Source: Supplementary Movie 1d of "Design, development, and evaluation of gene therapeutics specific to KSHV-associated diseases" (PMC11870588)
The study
The authors build an AAV8 vector (AAV8-TR2-OriP-TK) carrying an engineered herpes simplex thymidine kinase under Kaposi's sarcoma-associated herpesvirus (KSHV) regulatory DNA, and test it in cultured cells with the prodrug ganciclovir (GCV), a substrate of the kinase.

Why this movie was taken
It belongs to a set comparing drug treatments on KSHV-infected iSLK cells transduced with the vector in 6-well plates: (a) mock, (b) GCV 5 µM, (c) GCV plus the BRD4 inhibitor OTX015 (200 nM), (d) GCV plus the HDAC inhibitor SAHA (given as 1 µm, presumably µM). This one is probably (d). Single panel: transmitted-light image (grey) with green overlay, presumably GFP encoded by the KSHV genome (not stated for this movie). Incucyte images every 3 h; printed clock 0 to 3 d 18 h. Scale bar 400 µm; field 0.93 x 0.69 mm.

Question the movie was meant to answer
How do the number, shape and green fluorescence of the cells change over time under this treatment?

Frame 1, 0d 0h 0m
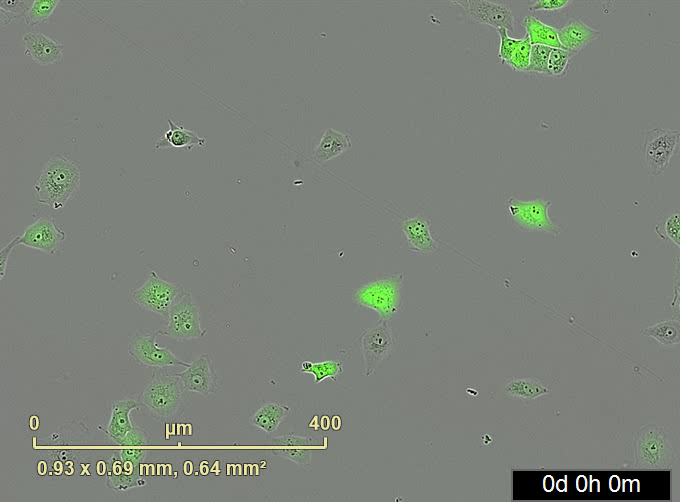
These are adherent epithelial-type iSLK cells carrying KSHV, which in its latent state is a nuclear episome that LANA tethers to host chromosomes and that is copied as the cells divide. The fluorescence is presumably GFP expressed from the viral genome, so it marks infected cells rather than the vector or its kinase. In the related iSLK.219 line this GFP is a constitutive reporter driven by a host promoter, with lytic reactivation read by a separate marker (PMC9879403). The AAV vector places thymidine kinase under KSHV regulatory DNA, which should favour its expression in infected cells. The kinase phosphorylates ganciclovir, cellular kinases complete the triphosphate, and its incorporation into DNA disrupts replication, so killing should be slow and depend largely on DNA synthesis. If this is the SAHA arm, HDAC inhibition would probably open viral chromatin, raising kinase expression and perhaps prompting lytic reactivation.

At the start the culture is sparse, with nearly 40 cells, counting those cut by the field edge, singly or in small groups and with ample room to proliferate. Most are flat and well spread, with distinct nuclei and nucleoli, so they look viable and attached. GFP ranges from intense in a few cells to barely detectable in others, probably reflecting differences in episome number or promoter activity. A few cells are contracted, including a bright one with a small rounded body at its edge, so some stress precedes any visible drug response. No cell is clearly in mitosis.

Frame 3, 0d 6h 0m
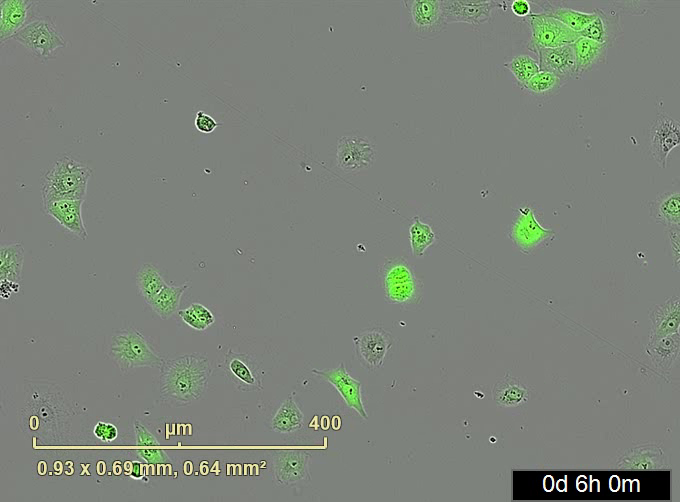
The culture is still cycling and motile at 6 h, with no coordinated killing. Ganciclovir triphosphate must first form and then be incorporated during S phase, so a delay is expected. By 3 h the large cluster carried two small rounded, touching cells at its edge. By 6 h two flattened neighbours lie there, which fits daughters respreading after mitosis. The brightest cell has apparently divided too: at 3 h it had contracted into two lobes with blebs at its rim, and by 6 h two abutting halves with a boundary between them are respreading. In the middle group, where one cell rounded at 3 h, two cells have become three. The 3 h sampling misses the cleavages themselves.

Not all rounding is division. The contracted bright cell noted at the start shed its attached body and became elongated, so its stress was reversible. The isolated upper-left cell has compacted. A granular, fragmented body at the left edge suggests an early death, perhaps unrelated to drug. New rounded cells, one lobed, could be mitotic or dying. GFP has risen by only about a fifth in isolated cells that can be followed, so there is no sign yet of broad viral activation.

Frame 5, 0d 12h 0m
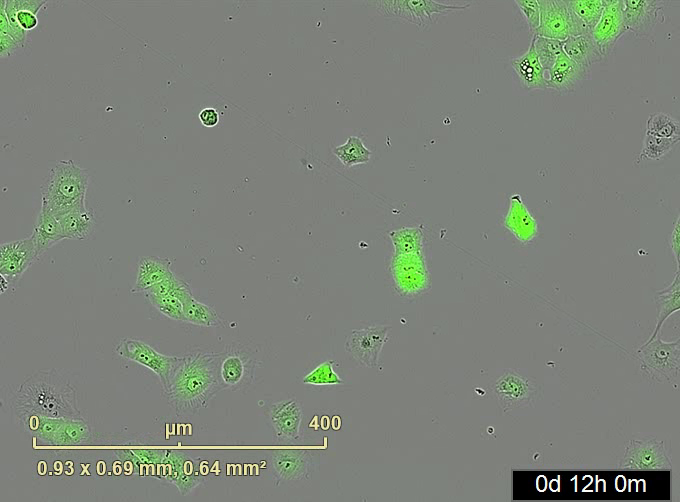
The infected cells are still dividing through 12 h, so any ganciclovir triphosphate made so far has not blocked mitosis. The lobed cell near the lower-left edge, ambiguous at 6 h, had become two flat neighbours by 9 h and so was probably mitotic. The weakly fluorescent cell at the right edge rounded into two bodies at 9 h, which are flattening side by side by 12 h. The lower cell of the left-hand pair has become two, the middle group now holds four cells, and a GFP-bright cell that was round at 9 h at the bottom has respread, probably as two. Ganciclovir enters DNA only as it is synthesised, so cells already past S phase could still divide.

Stress is confined to individual cells. The isolated upper-left cell has stayed rounded for 6 h, long for a normal mitosis, so it is probably arrested or dying. Two neighbouring cells at the tip of the large cluster have filled with vesicles, and the elongated bright cell has contracted. Total GFP in isolated flat cells has reached about 1.6 to 3 times its starting value while they kept or gained area, so they have made more of it; this is compatible with higher viral-genome expression under HDAC inhibition, but is not proof of lytic reactivation.

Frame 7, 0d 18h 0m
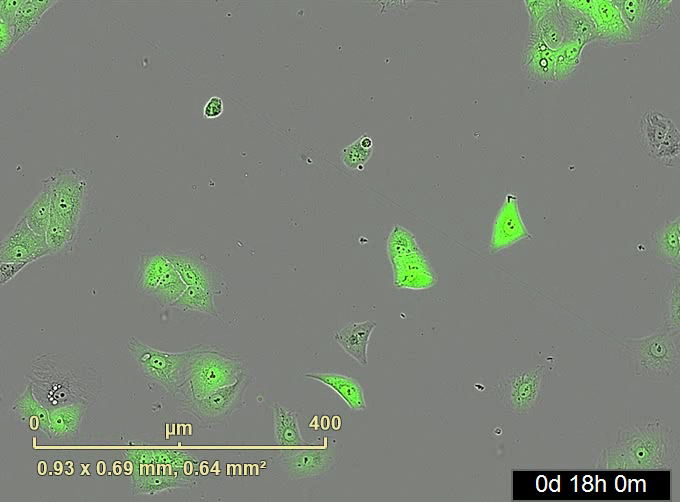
Division appears to be slowing: no rounded cell yields a clear new pair over these six hours, and none looks mitotic at 18 h. That would fit ganciclovir triphosphate stalling cells in S or G2, but the sample is too small and the interval too short to establish a block. The cell that was rounded at 12 h beside its bright neighbour in the lower-left group respread by 15 h as a single cell, so it had either only retracted or failed to divide.

Stress remains local and partly reversible. The small upper central cell contracted and blebbed at 15 h, then partly respread with a rounded body still attached, probably surviving membrane injury for now. The contracted, intensely fluorescent cell also elongated again. The isolated rounded cell has not recovered, which argues against normal mitosis, while the weakly fluorescent lower-left cell has gained a cluster of enlarged vesicles. Isolated cells now hold about two to four times their starting GFP, consistent with increased viral-genome expression, but still without widespread death.

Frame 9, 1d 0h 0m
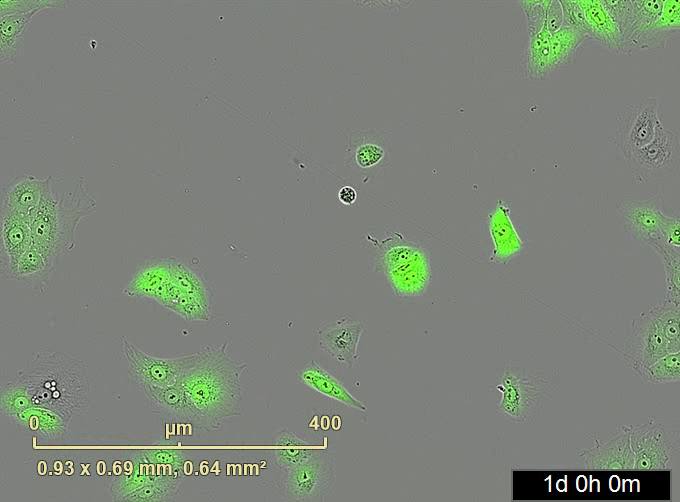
By one day, most infected cells have stopped visibly dividing but remain attached and motile. No new daughter pair can be followed over these six hours, and the extra cells at the right edge may simply have migrated in. The weakly fluorescent pair there is now two separate flat cells, confirming the division at 9 h. About 47 cells are visible, against nearly 40 at the start, and the area they cover has grown 1.6-fold; in the companion movie that is probably the mock arm it more than doubled over the same day. A treatment-linked slowdown is therefore likely, whether an S or G2 stall from ganciclovir or HDAC-inhibitor arrest, although starting densities differ.

The isolated rounded cell shrank further and then left its place, so it probably died and detached; the granular sphere now below the upper central cell may be its drifting corpse. The upper central cell has lost its attached body but stays anchored as a compact oval. The bright central cells have pulled in, leaving ragged remnants, and the middle group has compacted. GFP in followed cells has risen about two- to five-fold since the start. Comparable cells in the probable ganciclovir-only movie rose at most about 1.5-fold, so the increase fits SAHA acting on the viral genome's reporter. Vesicles persist in the weakly fluorescent lower-left cell but have diminished in the large cluster, so that stress can be reversible.

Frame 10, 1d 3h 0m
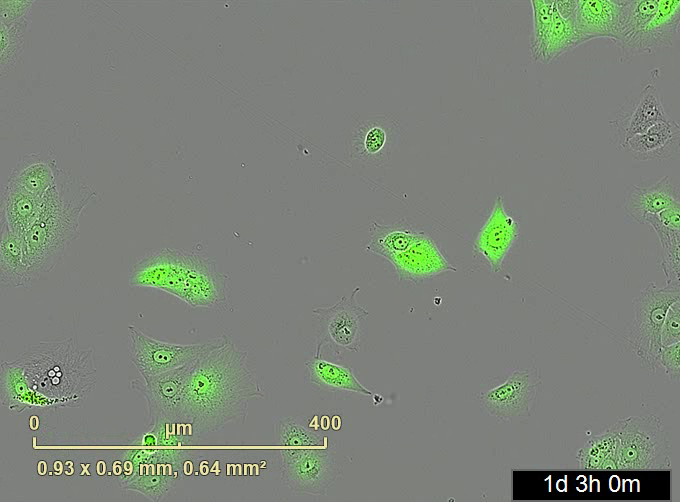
The infected cells are mostly recovering their spread shape, so the contraction noted at one day was largely reversible rather than the onset of spreading death. The bright central cells flatten again and extend pointed processes, with their nuclei and nucleoli clearer, and the bright single cell to their right broadens too. Both would need working adhesions and actin. As that single cell spread, its total GFP rose to about 2.4 times its starting value, so contraction cannot explain its brightness, and high viral-genome expression probably does.

Damage continues in individual cells. Beside the vesiculated lower-left cell, which keeps its vesicles, one GFP-positive neighbour has collapsed within 3 h into a granular strip along its edge, probably injured or dying. The upper central cell remains a compact oval within a thin skirt. The granular sphere below it has gone, as expected of a loose corpse.

In the bottom group, one cell has newly rounded and brightened. It could be entering mitosis or dying, so a complete division block still cannot be claimed.

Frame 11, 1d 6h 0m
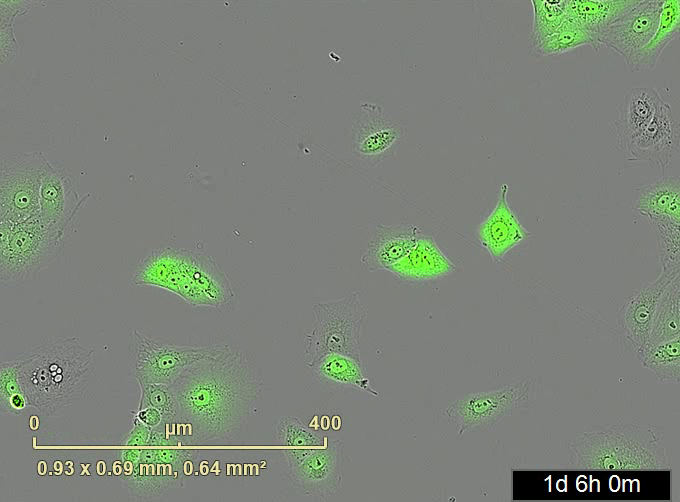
The infected cells are still recovering their spread shape, so their actin and adhesion machinery works while damage stays confined to a few cells. The upper central cell, compact since about one day, is flattening into a lens within a wider thin skirt, so it seems injured rather than dying. The weakly fluorescent cell above the bright tailed one has replaced its retraction fibres with a wide sheet that now touches this neighbour. The intensely fluorescent single cell is flatter, with a clear nucleus and nucleoli, and stays bright, again suggesting strong viral-genome expression. The brightest part of the central group shows two nuclei side by side, so the sisters from the 3 h division have stayed together or share one cytoplasm.

Death probably continues locally. Beside the vesiculated cell, the granular strip has given way to a dense, GFP-bright sphere, probably a condensed corpse. In the bottom group, no daughter pair follows the rounded bright cell; a pale sphere with a dark fragment lies nearby. If this is the same cell, losing GFP suggests membrane leakage and death rather than mitosis. With no clear new division, slowed cycling remains plausible, though its cause is unresolved.

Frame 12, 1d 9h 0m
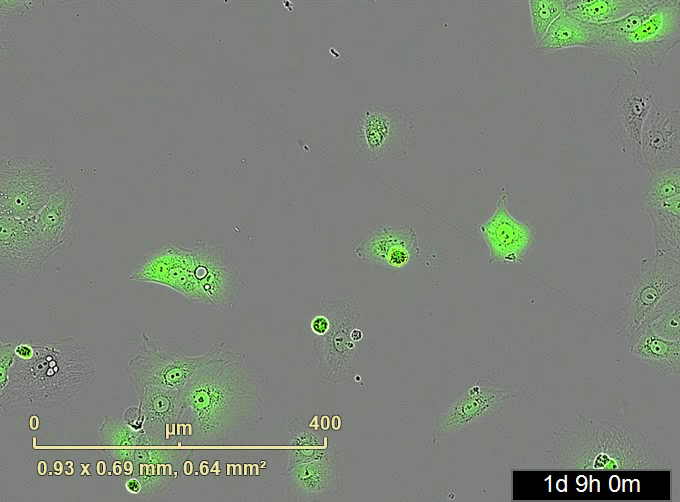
Death has become clearer and more frequent: GFP-bright cells that were flat at 1 d 6 h have rounded up within one 3 h interval. The tailed cell below the central group has apparently collapsed into a dense, clumped sphere, with smaller bodies scattered on and around its surviving neighbour. This resembles apoptosis, in which caspases dismantle the cytoskeleton and the cell shrinks and blebs. The sphere keeps its GFP, so its membrane is probably still largely intact, whereas the pale body nearby may be a fragment that has leaked. The bright part of the central group, which held two nuclei, is also now one granular sphere beside its dimmer neighbour; death is likely, but mitotic rounding is not excluded.

New dense GFP-positive bodies lie on the bottom group and the bottom-right cell. Such timing would fit replication damage from ganciclovir, though SAHA can also trigger apoptosis. The dimmer neighbours remain spread, so no bystander killing is evident yet. The bright single cell also survives, so high GFP alone does not determine fate.

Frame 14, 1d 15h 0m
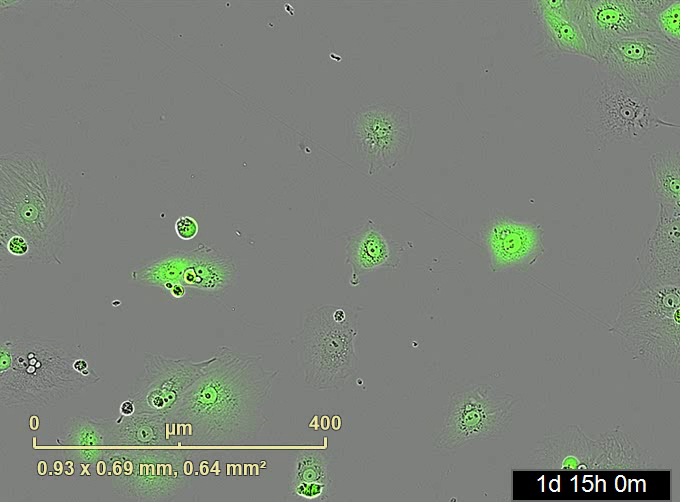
Infected cells are now being lost one after another, while their neighbours survive and spread into the gaps. The rounded member of the central group stayed granular and spherical through 12 h and had left its place by 15 h without leaving daughters, so death and detachment now look far likelier than the mitosis left open earlier. The middle group has also shrunk: of its four nuclei only two remain by 15 h, in a bright pair of survivors. At the right edge, a flat GFP-positive cell became a dense sphere by 12 h. By 15 h one cell of the left-hand group has probably done the same, and a GFP-bright cell at the bottom has clumped.

Each collapse takes about 3 h but starts at a different time, as expected if damage kills unsynchronised cells individually. The corpse beside the vesiculated cell appears to lose its GFP by 12 h, consistent with late membrane leakage.

Round bodies now overlie or lie inside survivors, including the bright pair, where some may be the lost members and others have drifted in; engulfment of debris is possible but unproven. No division is evident, so cell loss is not being replaced.

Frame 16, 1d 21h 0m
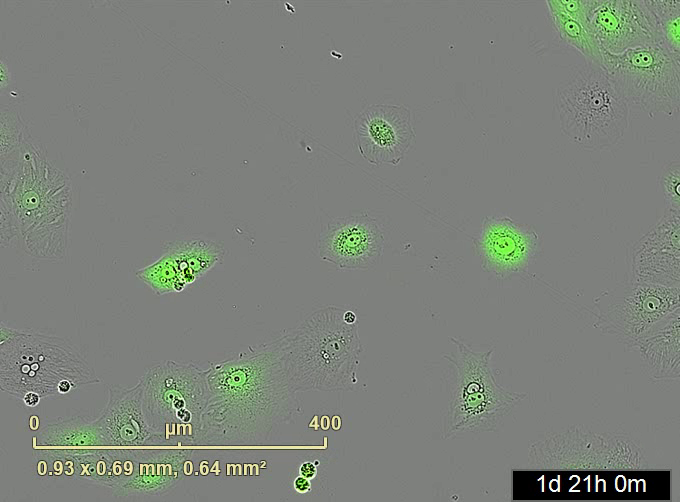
The infected culture keeps losing cells individually, and dying cells are now breaking down. The flat cell at the bottom, next to a clumped GFP-bright one at 1 d 15 h, collapsed by 18 h, and two dense, blebbed spheres remain there. Their granular texture and failure to respread favour apoptosis over daughter cells. The large sphere beside the bright pair was replaced by small clumps by 18 h, probably its fragments. A body at the pair's lower edge lost its GFP in the same interval, as did the bright body on the bottom-right cell, fitting late membrane leakage.

Survivors are still remodelling: the central cell, the dimmer neighbour left when its bright companion died, has rounded out its lamella, and the weakly fluorescent cell below it has spread to meet its bright neighbour. The upper central cell, flat at 1 d 15 h, has instead contracted within a thin skirt, a state it reversed once before. The lower-right cell has formed a large clear vacuole beside its nucleus, and clear bodies persist in the bright pair, as vacuoles or engulfed debris. No division is evident, so arrest remains plausible, but whether ganciclovir, SAHA or both cause it is unresolved.

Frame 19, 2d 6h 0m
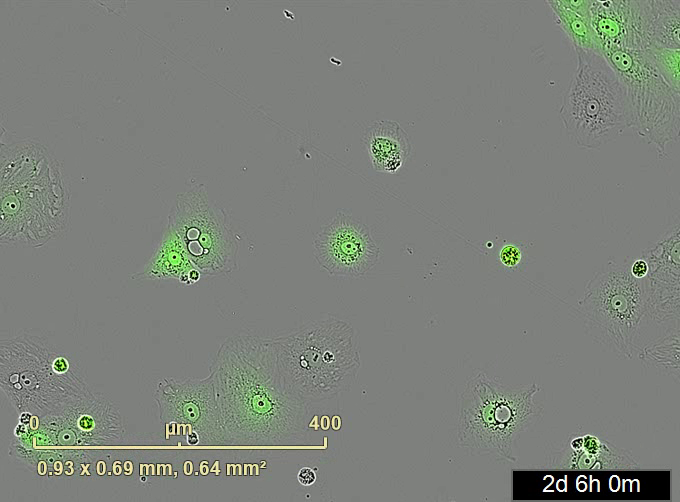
The infected culture is still dying cell by cell, and survival this far no longer predicts rescue. The intensely fluorescent single cell stayed spread through 2 d 0 h, then collapsed by 3 h into a granular sphere with a small fragment beside it. It remains rounded at 6 h, favouring apoptosis over mitosis; its high GFP had not protected it, only its death came later. The lower-left group also lost a flat GFP-positive cell by 3 h, probably now one of the dense spheres there. The lower corpse, collapsed since 1 d 18 h, kept GFP through 3 h and lost it by 6 h, so membrane leakage probably lags collapse by many hours.

Stressed survivors are vacuolating. In the bright pair's upper cell and the lower-right cell, clear vacuoles have enlarged beside the nucleus, favouring fluid-filled endolysosomal compartments over engulfed debris. Both cells remain attached. The upper central cell stays contracted with a granular body at its edge. No division is evident.

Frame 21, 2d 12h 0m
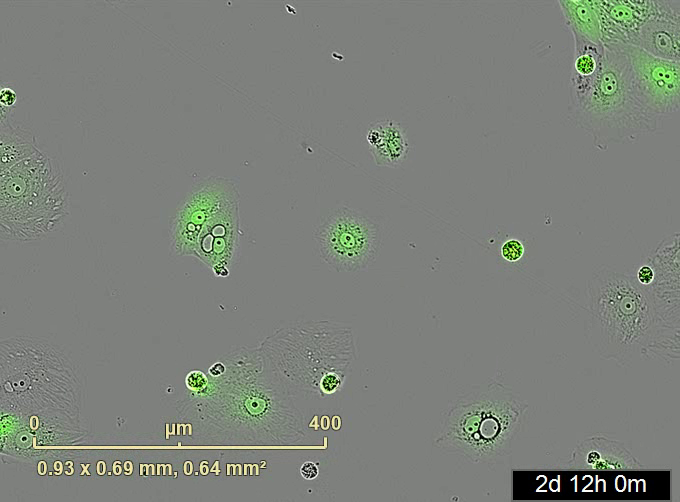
The infected cells continue to die asynchronously. In the bottom group, the smaller flat, GFP-positive cell collapsed by 2 d 9 h into a granular sphere with an attached body and is still rounded at 12 h, while its larger neighbour stays spread. The former bright single cell has kept its spherical shape and GFP for at least 9 h, which argues strongly against mitosis.

The two GFP-bright lower-left spheres were gone by 9 h, as loose corpses would be. GFP-bright spheres now lie on the dim spread cell beside the bottom group and on the dim upper-right cell; they probably drifted there, since both hosts are still present beneath them and neither has enough GFP to produce them. The upper-right cell has nevertheless contracted into a dark, narrow strip, so injury also reaches low-GFP cells. Bystander transfer of phosphorylated ganciclovir is possible, but so is direct SAHA toxicity.

Vacuolation is variable: the second cell of the bright pair has gained small vacuoles, the vesiculated lower-left cell's have shrunk, and the lower-right cell keeps its large one. No division is evident.

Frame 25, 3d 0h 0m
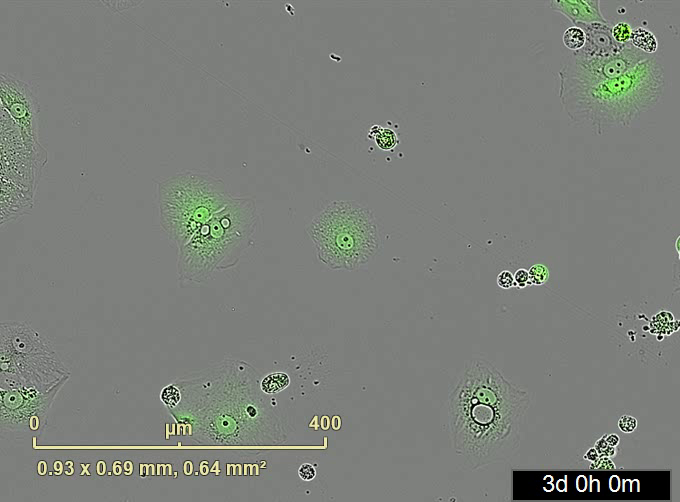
The infected culture is still dying cell by cell, down to about 14 spread cells from about 22 at 2 d 12 h, and weak GFP does not protect. The dim cell beside the bottom group was still spread, with its nucleus visible, at 2 d 21 h, then collapsed within 3 h into a granular oval amid scattered fragments. The weakly fluorescent right-hand cell did the same in that interval, becoming a blebbed cluster, as in apoptosis. In the upper-right cluster, dense spheres appeared at 2 d 15 h where flat cells had been, and two of its GFP-positive cells were lost. The upper central cell, long contracted, also rounded and fragmented. Low GFP need not mean low kinase, so ganciclovir, SAHA or bystander transfer could each contribute.

Corpses are passing into secondary necrosis: the former bright single cell swelled into a smooth GFP-filled bleb by 2 d 15 h and was gone by 18 h, while the bottom group's sphere lost its GFP by then, probably by membrane leakage.

Some injury reverses. The dim upper-right cell respread with a clear nucleus, so its earlier contraction was not terminal. The vesiculated lower-left cell stays flat. The bright pair widened and its vacuoles shrank, although the lower-right cell keeps its large one. No division is evident.

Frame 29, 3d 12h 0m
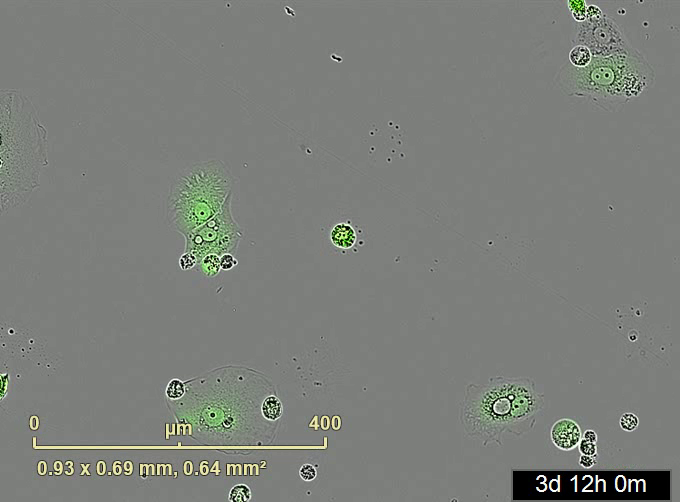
Loss of the infected cells has accelerated: only about seven spread cells remain visible, roughly half the number at 3 d. The intensely fluorescent upper-right cell collapsed by 3 h into a dense GFP-filled sphere. The central cell, which had recovered from earlier contraction, stayed flat through 6 h and was a granular sphere by 9 h. In the lower-left group, several flat cells broke down between 6 and 9 h, leaving scattered fragments. Such late collapse without visible division would fit delayed apoptosis from unrepaired replication damage, though SAHA could contribute.

Corpses also detach or decay, and the bottom-right GFP-positive one has swollen into a larger sphere, consistent with secondary necrosis. The three bodies now against the bright pair probably drifted from the loose chain on their right, so the pair itself survives. The upper-right survivor has granular debris on or inside it, perhaps engulfed. The lower-right cell's large vacuole has shrunk, but small vacuoles have multiplied as it contracts, so its stress persists.

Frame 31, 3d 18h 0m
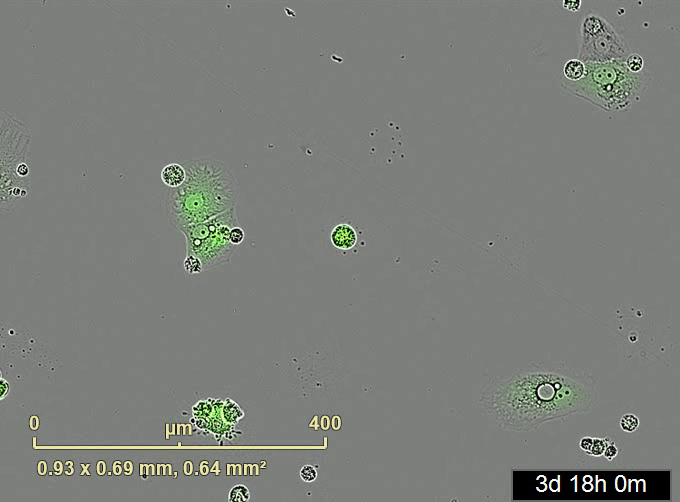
The infected culture ends with about six spread cells out of nearly 40 at the start. The large flat cell of the bottom group kept its nucleus and broad lamella through 3 d 15 h, then collapsed within 3 h into a blebbed, GFP-bright cluster that drew in the two corpses on its surface, as in apoptosis. The central cell is still a sphere 9 h after rounding, which favours death over mitosis.

Survivors remain active. The lower-right cell has respread and elongated around its large vacuole, so its last contraction was reversible. The GFP-bright body below the bright pair lost its outline and became a granular patch on or inside the lower cell, suggesting engulfment. The swollen bottom-right corpse had gone by 15 h, through lysis or detachment.

Overall, early divisions ceased, the first collapses came at about 1 d 3 h, and frequent unsynchronised deaths followed from 1 d 9 h. The companion movie that is probably the mock arm became confluent instead, so treatment-linked killing is likely. This fits delayed ganciclovir toxicity, but the movie cannot separate it from SAHA toxicity.

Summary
KSHV-infected iSLK cells probably report their viral genome through GFP, while the AAV vector supplies a kinase under viral regulatory DNA. The kinase phosphorylates ganciclovir, whose triphosphate damages replicating DNA, so killing should lag and follow S phase. If this is the SAHA arm, HDAC inhibition could raise expression of both kinase and GFP.

Nearly 40 cells were attached and mostly healthy at the start. They divided several times by 12 h, probably including the brightest cell, after which no new daughter pair could be followed. Many cells contracted, respread or enlarged, and total GFP in isolated cells rose two- to five-fold by 1 d. From about 1 d 3 h, and often from 1 d 9 h, individual flat cells collapsed into dense spheres, usually within one 3 h interval and at different times, resembling apoptosis. Some corpses later lost GFP, swelled or detached. Losses continued to the end, and about six spread cells remained at 3 d 18 h. This fits delayed, cell-by-cell ganciclovir toxicity after proliferation stopped, but arrest and cause were not measured directly.

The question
The movie answers the descriptive question fairly clearly, but attribution to the treatment only partly. Counting cells cut by the field edge, spread cells rose from about 38 to about 47 by 1 d 0 h, fell to about 22 at 2 d 12 h and 14 at 3 d 0 h, and ended at about six. Small polygonal cells became large and flat, some vacuolated, and many then rounded and fragmented (1 d 9 h, 2 d 12 h, 3 d 18 h). GFP strengthened in most followed cells by 1 d 0 h. The brightest flat cells later died, leaving moderate or weak survivors and temporarily bright corpses. Among the companion movies, identified only by file order, the probable mock arm grew from 24% to 97% cover by 2 d 12 h and the probable ganciclovir-only arm from 14% to about 50%, while cells here covered 10% at the start and only 17% then. Growth suppression by treatment is therefore likely, and stronger here than with ganciclovir alone. With one field per arm, different starting densities, no SAHA-only arm and uncertain movie identity, synergy and direct SAHA toxicity cannot be separated.

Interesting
1. Survivors became much larger, with clear nuclei and prominent nucleoli (0 d versus 2 d 12 h). This could mean growth continued without division, as in S/G2 arrest or senescence. Similar large flat cells appear in the probable ganciclovir-only movie, while the crowding mock cells mostly stay small, so SAHA is not needed for it; spreading into free space contributes. Measure cell volume, DNA content, EdU uptake, γH2AX and senescence-associated β-galactosidase.

2. GFP per cell rose two- to five-fold within a day here, against at most about 1.5-fold in three cells followed in the probable ganciclovir-only movie. HDAC inhibition of silencing on the viral genome would fit and supports this being the SAHA arm. In iSLK.219 cells such GFP is a constitutive, not a lytic, reporter (PMC9879403), so the rise does not show reactivation. I am moderately confident, with few cells. Test SAHA alone, with a lytic-promoter reporter, kinase blots and episome counts.

3. Large clear vacuoles formed beside nuclei, then shrank or persisted; some of these cells survived to the end, while the vesiculated lower-left cell died by 3 d 9 h. Swollen endolysosomes or macropinosomes are plausible; the vacuoles are certain, their identity is not, and a few small ones also occur in the probable mock arm. Use LAMP1 staining, LysoTracker and fluorescent dextran, with each drug alone.

4. GFP level did not simply predict fate: one intensely bright cell lasted until about 2 d 3 h, weak cells also died, and moderate ones survived. Kinase level, cell-cycle timing or bystander transfer could decide. I am moderately confident, given few cells. Track kinase and FUCCI reporters with an annexin V dye, and co-culture vector-negative cells.

